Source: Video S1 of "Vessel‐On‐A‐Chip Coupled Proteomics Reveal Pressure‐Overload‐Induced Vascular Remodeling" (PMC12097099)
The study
The authors grow the mouse aortic smooth muscle cell line MOVAS inside rat tail collagen type I in a microfluidic chip, and apply cyclic pressure to imitate the stretch of a normal or a hypertensive artery. The cell culture layer lies above a pneumatic layer, separated by an elastic PDMS membrane.

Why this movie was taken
It is part of the basic description of the device. It appears to be a transmitted-light view of the central cell channel, with no fluorescent marker described. The channel is bordered by two columns of trapezoidal pillars, which are probably the pale blocks at the left and right edges; the columns are 1 mm apart. Pressure in the pneumatic layer is cycled at 1 Hz by a push-pull pump. The device is run at 0 to 30 mbar or 0 to 110 mbar; which range was used here is not stated. No clock or scale bar is visible, and the frame interval is not given.

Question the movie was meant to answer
What happens to the collagen gel and the cells in it while pressure is cycled beneath them?

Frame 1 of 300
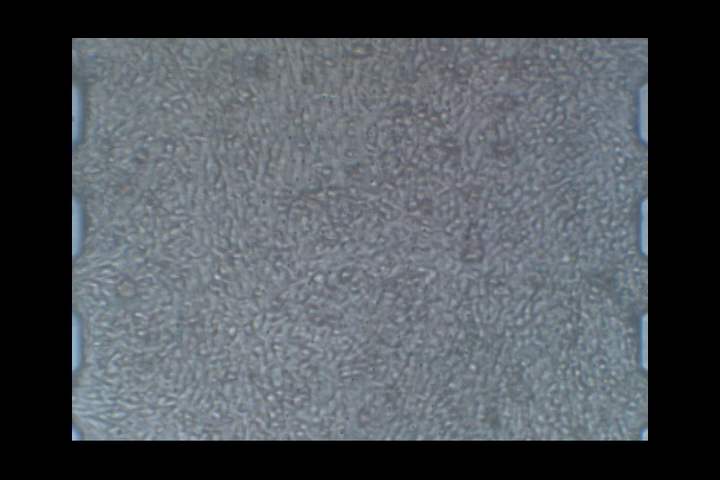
Smooth muscle cells in an artery wall are stretched with every heartbeat. They grip collagen through integrins, which link it to the contractile actomyosin cytoskeleton, so cells and matrix carry load together. Here MOVAS cells in collagen I stand in for that wall. Pressure pulses at 1 Hz should bend the PDMS membrane beneath them and pass the strain into the gel, and the movie tests whether gel and cells deform with each pulse, recover, and stay attached.

The cells now form a dense, apparently continuous population that fills the channel from one pillar column to the other, with no visible tear or retraction from the pillars. Many are short and spindle-shaped, as expected of spread, adherent smooth muscle, and neighbours align in local patches without one common direction across the channel. Near the lower left pillars, cells fan out toward the gaps, probably because cell traction and the anchored gel orient cells and fibres there. Refractive contrast shows cell outlines but neither collagen fibres nor stress fibres, and overlapping cells at different depths blur together.

One frame cannot show whether the membrane is at rest or already pressurised, so this is only a reference position for judging displacement.

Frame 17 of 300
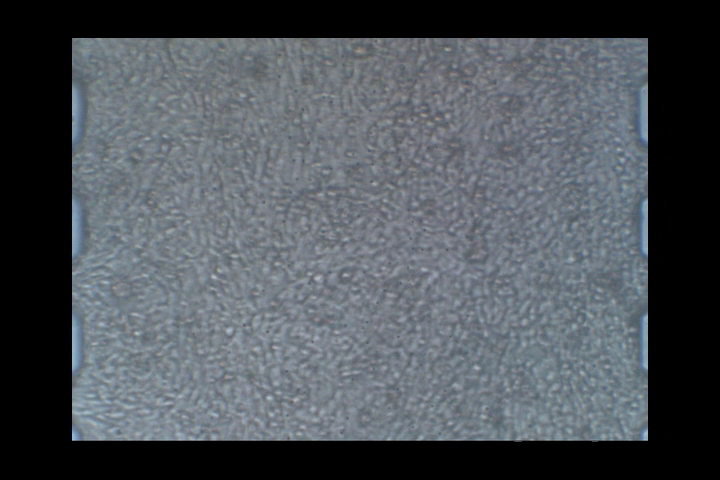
The gel and its smooth muscle cells are now being deformed together, probably by rising pressure beneath the membrane. The tissue barely changes at first, then cells on both sides of the midline move outward toward their nearer pillar column, by a third to half a cell length (about 8–9 µm if the pillar faces are 1 mm apart). Cells at the midline hardly move, as expected if the layer bows between fixed supports. Cells facing the right pillars also stay nearly still, but those near the left pillars and in the gaps between pillars shift by several micrometres, so only the pillar faces seem to pin the layer. Contrast changes across the channel, and the compact structure right of centre fades, which suggests vertical movement through focus; this blur limits any strain estimate.

Neighbours keep their arrangement and no tear opens, so the cells are probably carried passively through their collagen adhesions rather than crawling or contracting. In-plane strain is uneven: about 2% at the midline, 3–4% partway to the pillars, and compressive closer to them. The first frame was probably near the resting end of the cycle, but the direction of membrane bending is not directly visible, and elastic recovery remains to be seen.

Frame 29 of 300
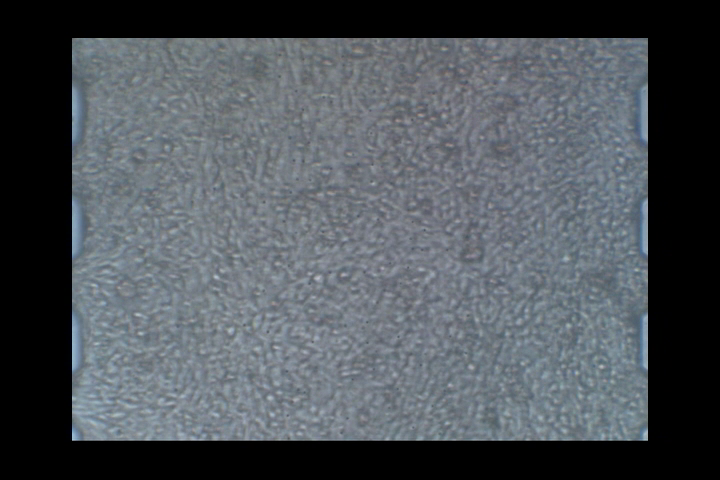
The gel and its smooth muscle cells now recoil toward the midline, probably because falling pneumatic pressure lets the stretched PDMS membrane and collagen return stored elastic energy. The right side leads: its cells slip inward by about 2 µm while those on the left are still fully displaced. Both sides then move inward together by about 6 µm, leaving the right side almost home and the left still about 2 µm outward. Cells near the midline shift slightly toward the left pillars, so the layer probably does not unload quite symmetrically. The compact structure right of centre regains its outline, consistent with the layer moving back vertically through focus.

Neighbours keep their arrangement on both sides, which favours passive recoil through intact cell–collagen adhesions over active contraction. A new image appears only about every five frames, so the apparent quick step need not be an abrupt pressure release, and pressure itself is not visible. This supports largely elastic behaviour, but full recovery is not yet established.

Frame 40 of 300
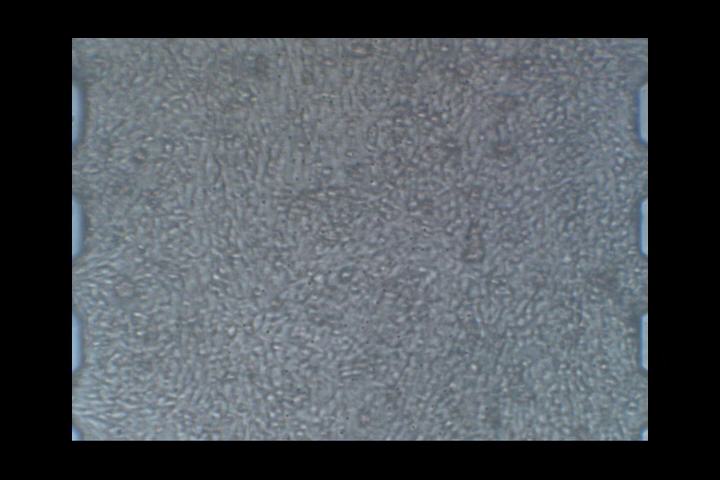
The gel and its smooth muscle cells finish their recoil, pass briefly through rest, and then begin a second stretch, probably as pressure beneath the membrane falls to its lowest and rises again. The left side completes its late return by slipping inward about 3 µm, while the right side has little left to recover. Cells on both sides then move outward together, by roughly 3 µm on the left and 2 µm on the right, while the midline and pillars stay in place. Opposite motion on the two sides marks this as stretch rather than chip drift.

The compact structure right of centre regains its darker upper part through the rest and into the new stretch, and cells near the lower right pillars begin to turn from dots into streaks. The layer is therefore probably moving in depth almost continuously rather than lying still. No tear opens and the population stays continuous up to the pillars, so cell–matrix attachment appears to have survived the pulse. The resting arrangement closely matches the starting one, supporting mostly elastic recovery.

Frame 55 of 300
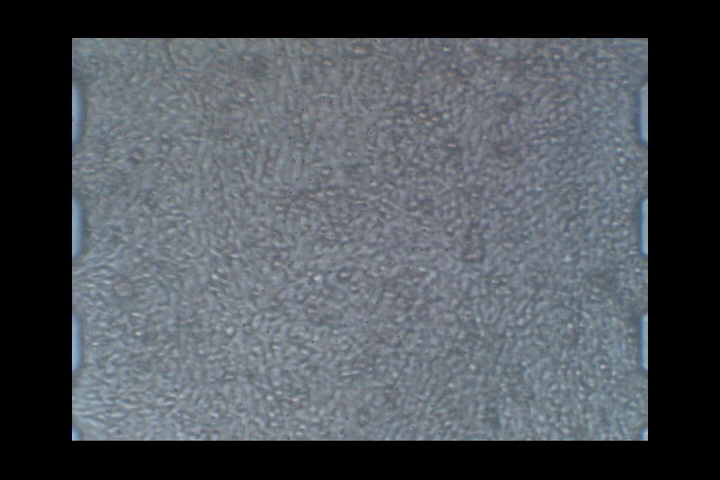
The gel and its smooth muscle cells complete a second stretch and begin to recoil, so the load is recurring, as expected from cyclic pressure beneath the membrane. Cells on both sides move outward to an almost equal peak of about 9 µm, then start back. The pillars stay fixed, which argues against drift of the whole chip.

The recoil is unequal. By the end, right-side cells have returned about two thirds of the way, left-side cells only about a quarter, and midline cells sit 1–2 µm toward the left pillars. Both halves change at the same image refresh, so this order is probably real: the layer seems to unload from the right, perhaps because membrane bending or gel anchorage differs between the sides.

The return comes roughly 30 frames after the last one, which would fit 1 Hz at about 25–30 frames per second, though the frame interval is unknown. Cells near the lower right pillars change from streaks to bright dots, and the compact structure's upper part fades again, as after the first recoil. Neighbours stay together without tearing, so the cells are probably still carried by attached, mostly elastic collagen.

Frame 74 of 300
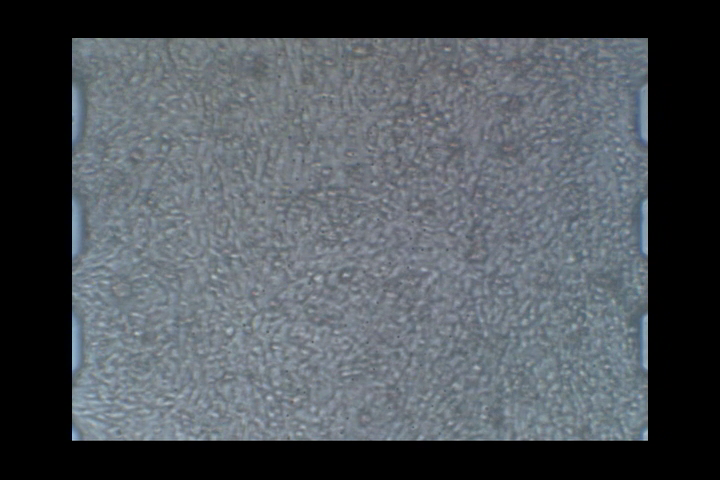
The gel and its smooth muscle cells finish their recoil, rest briefly, and are then stretched a third time, so load and unload phases alternate. The larger recovery is on the left, where cells still held outward slip back about 7 µm; right-side cells have only the last 2–3 µm to go. After a pause, cells on both sides move outward together to about 8 µm, a third to half a cell length, while the pillars stay put and the midline returns to its place. This onset comes roughly 30 frames after the last, supporting the period inferred earlier.

As the stretch grows the compact structure loses its outline, as before, so the layer probably also moves out of focus. Near the lower right pillars, cells appear as dots at rest and as streaks as stretch begins. That reversible change probably reflects depth or tilt, since cells are unlikely to remodel within a pulse. Neighbours stay together without visible tears, consistent with passive transport by attached collagen. With one new image about every five frames, the apparent steps may simply sample a smooth rise.

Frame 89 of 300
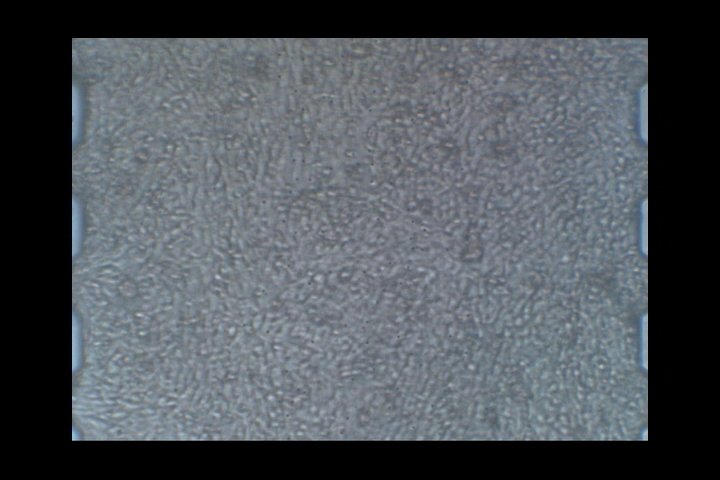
The gel and its smooth muscle cells reach the peak of the third stretch and then release it, completing another load cycle. Right-side cells creep inward by about 1 µm while left-side cells still gain slightly, then both sides slip inward. At that first large return the right side is almost home, while the left is still outward by nearly half its peak displacement; it completes its recovery afterwards. The left therefore again unloads later than the right, although both end close to their resting places after a similar total travel.

Central cells shift only slightly and the pillars stay fixed, which argues against chip drift. With the return, the compact structure regains its outline and cells near the lower right pillars become dots again, probably as the layer comes back to its resting depth.

This release again follows the last by roughly 25 to 30 frames. The smooth turn from stretch to recoil on two sides at different times favours uneven unloading of membrane and gel over cell contraction, though the slow image refresh hides its exact course. Neighbours stay together without visible tears, so the attached collagen still appears largely elastic.

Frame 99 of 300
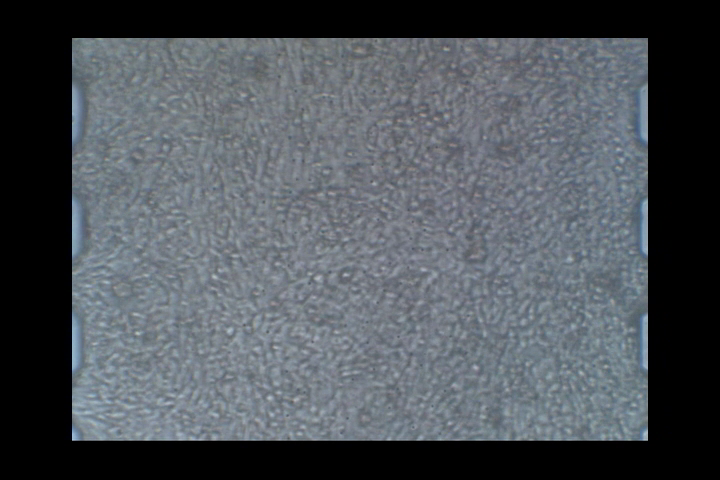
The gel and its smooth muscle cells rest, then enter a fourth stretch, again probably as the pump raises pressure under the membrane. The onset is gradual: cells on the left first move outward by 2–3 µm and those on the right by about 1 µm, then a larger movement carries both sides to about 6 µm, roughly a third of a cell length. Central cells and pillars hold still, so the tissue widens on both sides of the midline. Landmarks on opposite sides separate by about 2.5%, so in-plane strain is only a few percent, though movement through focus makes this rough.

During the rest, the compact structure's upper part slowly darkens, then its outline fades as the stretch grows, repeating the settling and defocus of earlier cycles. No tear opens, consistent with intact attachment.

The dark specks stay fixed beside moving cells, so they probably lie outside the deforming layer, perhaps in the optics.

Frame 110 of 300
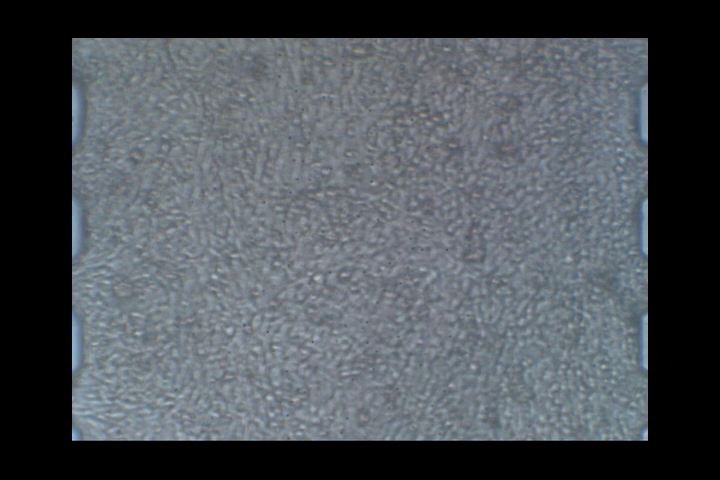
The gel and its smooth muscle cells reach the peak of the fourth stretch, then clearly begin to recoil as pressure under the membrane probably falls. Cells on both sides first move further outward, to nearly 9 µm. Right-side cells then slip back by about half of that, whereas left-side cells return by only about 1 µm and midline cells shift slightly toward the left pillars. The right half is therefore again unloading before the left; the pillars stay put.

Focus changes with the sideways return: the compact structure regains a squared outline, while streaks near the lower right pillars begin to break into dots. The layer is therefore probably moving back in depth as it narrows. Near a bowed membrane's midline, vertical travel can exceed in-plane displacement, so focus is a sensitive sign of unloading.

The release comes roughly 30 frames after the last, again fitting a regular cycle. Neighbours keep their places without visible tears, consistent with attached cells being carried passively by the collagen.

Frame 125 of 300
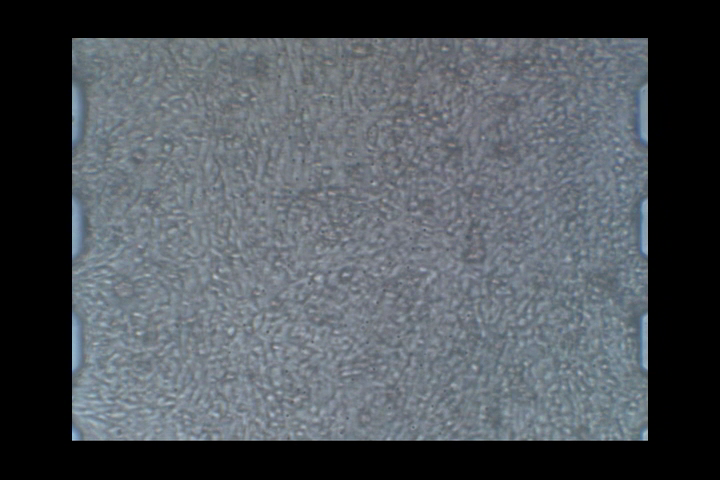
The gel and its smooth muscle cells complete the fourth recoil, rest briefly, then begin a fifth stretch, probably following pressure release and renewed pressure beneath the membrane. The right side slips inward by its remaining 4 µm, but the left, which had barely started back, recovers nearly 8 µm. Both sides stay almost still, then move outward together late on, by about 4–5 µm on the left and 3–4 µm on the right. The pillars stay fixed, and the new onset again follows the last by 25 to 30 frames.

The left side thus recoils late but is not late in loading. Slow drag alone should delay both, so asymmetric unloading, from uneven membrane bending or gel anchorage, seems the better guess.

During the rest, the compact structure's upper part darkens; as stretch resumes, its base softens and dots near the lower right pillars become streaks. This again suggests movement in depth. Neighbours stay together without visible tears, supporting repeatable, largely elastic deformation with cells still attached.

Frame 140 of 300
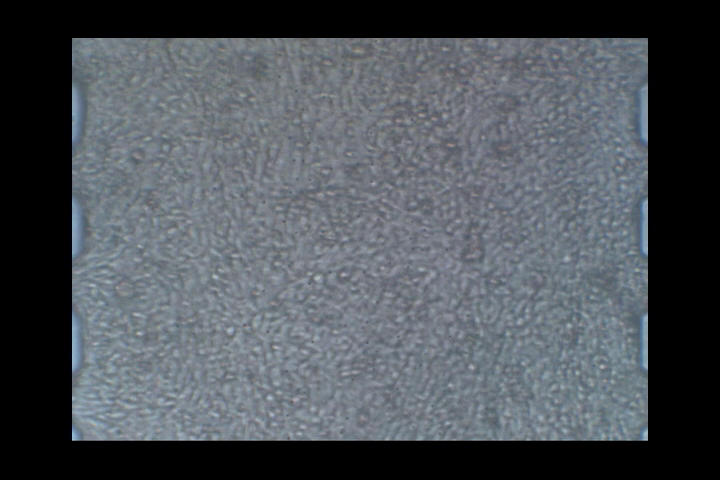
The gel and its smooth muscle cells complete their fifth stretch, then recoil, probably as pressure beneath the membrane rises and is released. Cells on both sides more than double their outward displacement, reaching 8–9 µm. Later in the interval the right side slips back to within about 2 µm of rest, while the left is still about 5 µm outward. Midline cells again shift 1–2 µm toward the left pillars and the pillars stay put, so the layer unloads from the right.

With the return, the compact structure's squared base sharpens and streaks near the lower right pillars become dots, so the layer probably moves back toward its resting depth.

Each rise has been spread over several successive images, followed by a rounded peak. Cells therefore probably experience a smooth pulse rather than on–off loading, although an arterial pulse rises faster and falls more slowly. Strict repetition at this rate favours pump timing over cell contraction. Neighbours stay together without visible tears, so the attached gel still recovers largely elastically.

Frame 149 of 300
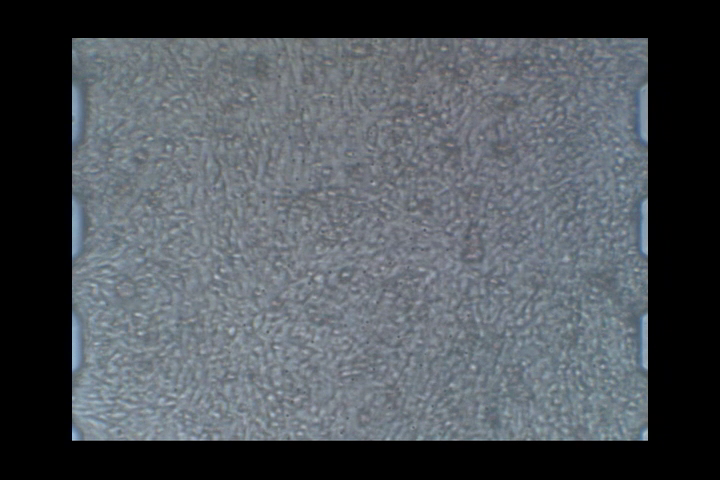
The gel and its smooth muscle cells pass through the unloaded phase, with the left half only now finishing its recoil. Right-side cells have just the last 2 µm to return, while cells between the left pillars and the midline slip inward by about 6 µm, roughly a quarter to a third of a cell length. The pillars do not move, so this is local relaxation rather than chip drift, and it repeats the right-before-left order of earlier recoils. Late in the interval left-side cells edge outward again by about 2 µm and right-side cells by less than 1 µm, so a new stretch is probably just starting.

Air pressure should equalise under the membrane faster than this, so the lag probably comes from uneven gel anchorage or membrane bending, perhaps helped by fluid and fibres rearranging in the collagen.

The compact structure's upper part darkens again and elongated cells at upper left gain contrast, so the layer is probably still settling in depth. Neighbours keep their arrangement without visible tears.

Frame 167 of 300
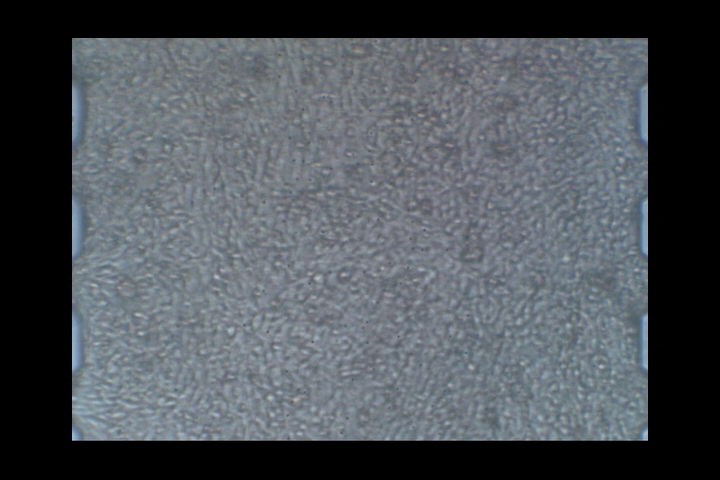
The gel and its smooth muscle cells go through a sixth stretch and then recoil, probably as pressure beneath the membrane rises and is released. Cells on both sides move outward in two successive images, to about 6 µm and then 8–9 µm. The right side next gives back about 3 µm while the left stays at its peak, and finally both slip inward, the right nearly to rest and the left to within about 1–2 µm of it. The stretch thus rises to a rounded peak rather than being held, and the right side again unloads first. Onset and release follow the last ones by roughly 25 to 30 frames.

The compact structure's outline fades toward the peak and starts to recover with the first inward movement on the right, while streaks near the lower right pillars later become dots. Vertical and sideways unloading therefore appear to begin together.

Some left-side cells finish slightly outward of their earlier resting place, a small shift that fits their lagging recoil. Neighbours and pillars keep their arrangement without visible tears, so attachment still appears intact.

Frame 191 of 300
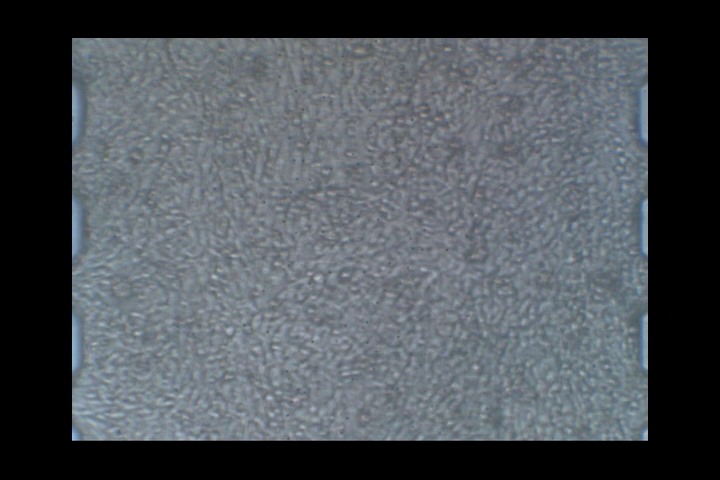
The gel and its smooth muscle cells rest, are stretched a seventh time, and are still held at the end, probably because pressure beneath the membrane has risen and not yet been released. Right-side cells stay put for about the first third of the interval, then move outward by about a third of a cell length over a few frames and hold. Left-side cells end displaced outward by a similar amount, while central cells and pillars stay fixed, so the earlier left-side lag does not prevent an almost symmetrical stretch.

The distance between the compact structure and a dark body in the left half grows by about 2–3%. That supports the earlier strain estimate, although an overhead view misses length added by tilting.

Near the lower right pillars, dots become streaks as the layer probably tilts, and the compact structure's base softens. The onset again follows the last by roughly 25–30 frames. No tear appears, so repeated loading has not visibly detached the cells or gel.

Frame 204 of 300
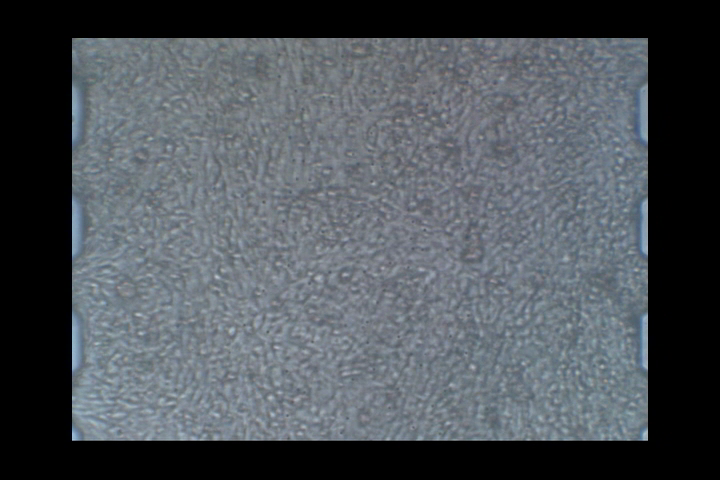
The gel and its smooth muscle cells complete the seventh recoil and then rest, probably because pressure under the membrane has been released. Right-side cells slip inward at once by about 6 µm, most of their displacement. Cells on the left give back only 2–3 µm at first and recover the other 7 µm a few frames later, while midline cells are briefly carried 1–2 µm toward the left pillars and the pillars hold still.

This left-side delay has now recurred, although stretch was nearly symmetrical. Both halves refresh in the same image, so it is not an updating effect. It probably reflects uneven unloading of the membrane or local gel anchorage, since viscoelastic drag alone should also have slowed the left side's stretch. The distance from the compact structure to the dark body on the left shrinks by about 2–3%, reversing the last stretch.

The compact structure's base sharpens and streaks near the lower right pillars become dots as the layer probably returns in depth. Neighbours stay together without visible tears, so the attached gel has again recovered most of its strain.

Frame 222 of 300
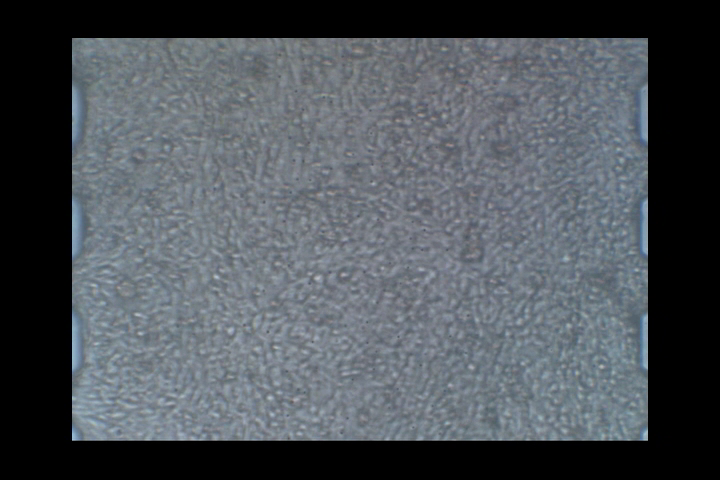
The gel and its smooth muscle cells are stretched an eighth time and then recoil, probably as pressure beneath the membrane rises and is released. Cells on both sides move outward by 5–6 µm within the first few frames and reach about 8 µm in the next image. Right-side cells then begin to slip back by about 2 µm while the left stays at its peak, and near the end both return, the right close to its starting place. Onset and release again each follow the last by roughly 25–30 frames.

The compact structure's base blurs during the stretch and sharpens with recoil, while dots near the lower right pillars become streaks and then partly return to dots, as the layer probably moves in depth and back.

The dark body on the left still sits a few micrometres outward, so the left side is lagging again. Its recurrence by a similar amount favours a fixed local cause, such as membrane bending or gel anchorage, over progressive damage. Neighbours and pillars keep their arrangement without visible tears, so repeated loading has not visibly weakened attachment.

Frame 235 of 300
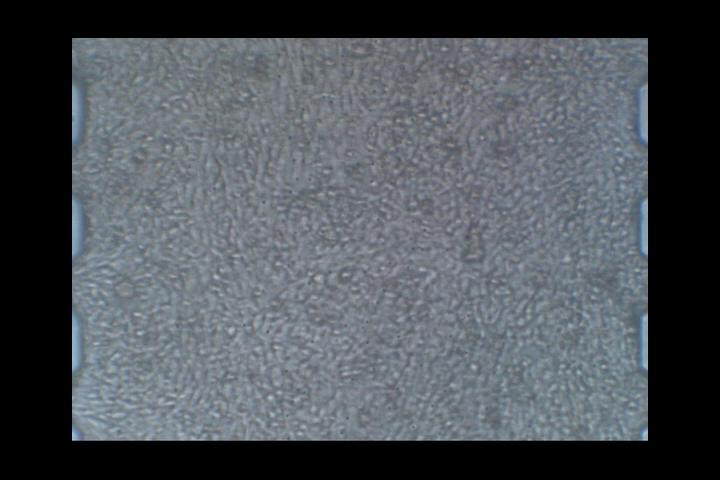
The gel and its smooth muscle cells finish the eighth recoil, rest, and begin a ninth stretch, probably as pressure rises again beneath the membrane. Right-side cells are already close to rest and move little, while cells on the left, including the dark body, slip inward by about 3 µm, so that side again finishes its recoil after the right. In the next image both sides have moved outward, by 3–4 µm on the left and about 2 µm on the right, while the midline and pillars stay put.

The compact structure's upper part darkens during the rest, and cells near the lower right pillars turn from dots into streaks as this first small sideways shift appears. Depth and width therefore seem to change together, although the visible change in focus is the more striking: a nearly flat membrane can rise and tilt appreciably while lengthening very little. The onset comes 25 to 30 frames after the last. Neighbours remain together without visible tears.

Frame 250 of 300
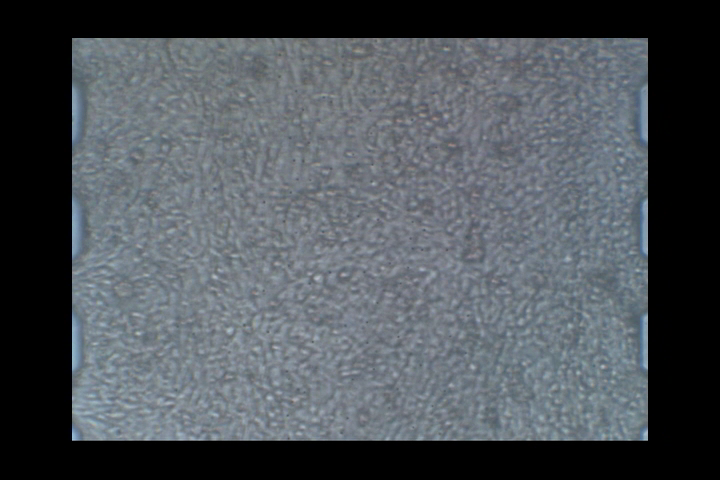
The gel and its smooth muscle cells go through most of a ninth stretch and then begin to release it, probably as pressure beneath the membrane rises and falls. Cells on both sides move outward to about 7 µm and then to nearly 9 µm, passing through a rounded peak. Right-side cells then slip back, leaving about 3 µm still to recover, while left-side cells, including the dark body, give back only 1–2 µm and remain about a third of a cell length outward. Midline cells again sit slightly toward the left pillars.

The compact structure's base sharpens with recoil, and some streaks near the lower right pillars become dots, so the layer probably returns in depth. The left side is thus lagging as in earlier recoils. Because it has recovered late each time, this is probably delayed unloading rather than permanent strain.

Neighbours and pillars keep their arrangement without visible tears, consistent with intact attachment.

